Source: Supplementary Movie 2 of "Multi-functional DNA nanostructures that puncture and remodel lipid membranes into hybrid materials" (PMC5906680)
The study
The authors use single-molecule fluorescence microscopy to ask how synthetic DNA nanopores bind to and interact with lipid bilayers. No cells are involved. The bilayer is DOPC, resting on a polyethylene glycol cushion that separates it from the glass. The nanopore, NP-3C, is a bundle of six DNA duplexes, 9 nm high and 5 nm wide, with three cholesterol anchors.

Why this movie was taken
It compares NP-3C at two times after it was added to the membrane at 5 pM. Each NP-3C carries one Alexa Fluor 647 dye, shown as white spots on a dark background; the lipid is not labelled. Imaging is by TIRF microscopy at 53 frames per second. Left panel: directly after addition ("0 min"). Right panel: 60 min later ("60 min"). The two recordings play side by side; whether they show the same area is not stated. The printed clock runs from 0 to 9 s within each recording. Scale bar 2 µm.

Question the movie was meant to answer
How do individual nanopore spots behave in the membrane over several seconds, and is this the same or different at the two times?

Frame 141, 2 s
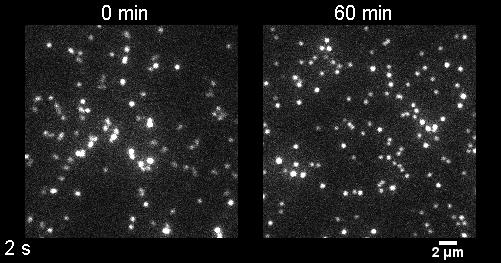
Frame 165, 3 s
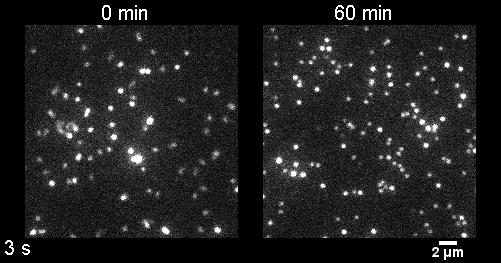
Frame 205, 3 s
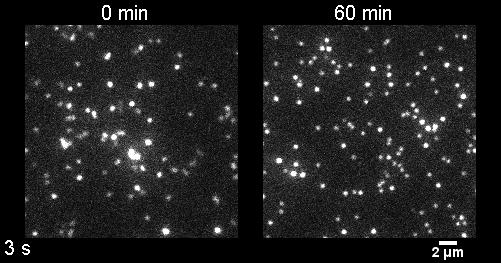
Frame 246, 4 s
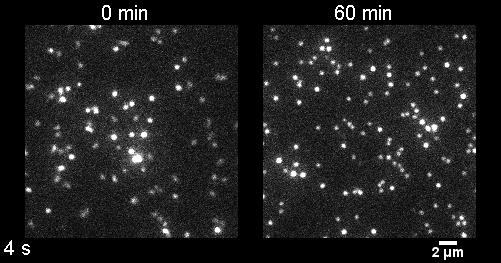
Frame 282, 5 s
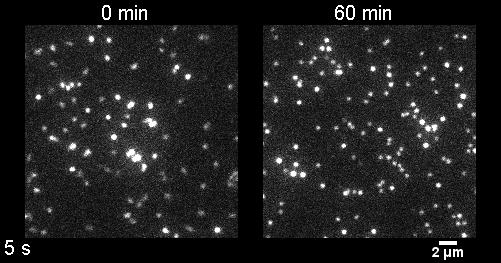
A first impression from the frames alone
A local group gains resting pores within seconds, a possible capture of mobile pores in view. The site starts with a close pair, then gains a creeping bright spot around frames 143-157. By frames 457-500 it shows four to five resolved spots spaced roughly 0.7-1 µm apart. Most other crowds in the field disperse within tenths of a second. This is the best place in the movie to look for a pore going from free to held, the conversion that the two-time comparison only implies. The spacing is far larger than a 9 nm pore, so a micrometre-scale sticky patch or cluster of defects fits better than direct pore contact. Exchange of visitors and overlap leave the capture unproven.

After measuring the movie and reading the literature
A wandering pore gets caught on a line
In one recording of DNA nanopores on an artificial membrane, one bright wandering spot stops roaming and stays for the remaining 6.5 seconds beside three spots already there, sliding along a narrow line that may be a thin lipid tube rather than a round sticky patch.

No lipid is labelled, only one capture was found, and my automated test for linear tracks failed on the authors' own nanotube movie (0 of 13 tracks). The cause is therefore untested.

The first reader saw a small group in the 0 min panel grow from a pair to four or five spots and suggested a sticky patch catching free pores. The growth is smaller than described, the capture is real, and the patch looks like a line.

Three members, A, B and a dim C, are present in the first 50 frames. One bright member, N, arrives. It roams with a radius of gyration of 0.81 µm and docks near B at frames 154-158. For the other 345 frames it stays within 0.67 µm of its median place; free diffusion at its earlier rate would give that with probability of about 10^-12 or less. Its identity through the overlap depends on fits to saturated spots, though no bright spot is seen leaving in the frames viewed. The fifth spot is dim visitors. The panel's held sites do not rise overall, 13 to 14 throughout.

After docking N slid along an axis near 50°, with spread 0.29 µm along and 0.045 µm across. B had moved along a line at 51° before N came. A simulated isotropic spot was stretched by the same fit, but only to 1.4:1. In the late frames, where overlap is least, N's small movements keep the 55° axis. Localizations draw a narrow bent feature ending at A and C, and visitors zigzag between N and C. A second line of about 3.5 µm lies in the same panel.

A short lipid nanotube is my preferred reading, at 0.55. The paper describes such tubes elsewhere, with immobile pores at edges and branches. Against it, N's upper path runs about 0.4 µm from B's, so a branch or fold is needed. A groove in the cushion would guide pores too, and 2 of 58 NP-1C tracks in Movie 3 are also linear.

No lasting capture was flagged in Movies 1 or 3 (0 of 2 movies); two flags in the 60 min panel are a slider and an unexamined site. This event is not clean evidence for free pores becoming membrane-spanning and immobile. The paper uses this movie for mobile and immobile fractions, and I found no single capture or tube reported in it. It is one new case of a known behaviour; labelled lipid would decide.

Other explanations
1) Groove or scratch in the PEG or glass guiding the bilayer: gives the same line without a tube; not excluded, and favoured by linear NP-1C tracks; 0.2. 
2) Round sticky patch or defects (first reader): against, N is 6:1 elongated and B was linear before docking; 0.1. 
3) Pore-pore attraction to the held clusters: N stays 0.5-1.0 µm from B and keeps sliding, so no direct contact at the measured separation; may explain the late stop; 0.1. 
4) Fit coupling between saturated neighbours, drift or bleaching: drift excluded; fit bias is real but smaller than the effect in simulation; 0.05. 
Contributing, not exclusive: insertion or friction on PEG anchors may explain the near-standstill after frame 400, though it would not give a line. Chance visits are excluded for N by dwell but fit the dim extra spots.

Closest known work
Nearest, and the only paper opened: PMC5906680 (source). Same: pore, membrane, nanotubes with one-dimensional diffusion, held pores at tube edges, clustering, slower oligomers. Left as new: one recorded passage of a pore from roaming to sliding on a line, in a recording the paper uses for flat-membrane mobility. 
Not opened, title and opening seen only: PMC13329991 (lipid-anchored DNA origami tracked on plasma membranes), PMC9268156 (DNA origami assembling on a bilayer, high-speed AFM), PMC10086847 (perfringolysin O assembly and insertion). Five searches run; none returned tube capture of a single DNA pore, but this is a small search.

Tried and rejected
The four-spot fit lost N near frames 260-285 by swapping to a passing visitor. A five-spot fit gave no output and was replaced by the constrained fit of a check, whose amplitudes sit at bounds and were not used. The first simulation crashed and was rerun. The automated gained-site test flags two sites in the 0 min panel: this one, and B reappearing at (132,156); not two captures. Apparent mobile-to-held changes elsewhere coincide with spots passing held sites and are probably track swaps. The linear-track test failed on Movie 7. The free-walk comparison (0.25% of 345-step walks reach 6.4:1) is only a guide, as N is confined and was picked after the fact. The idea that the whole group is new was rejected.

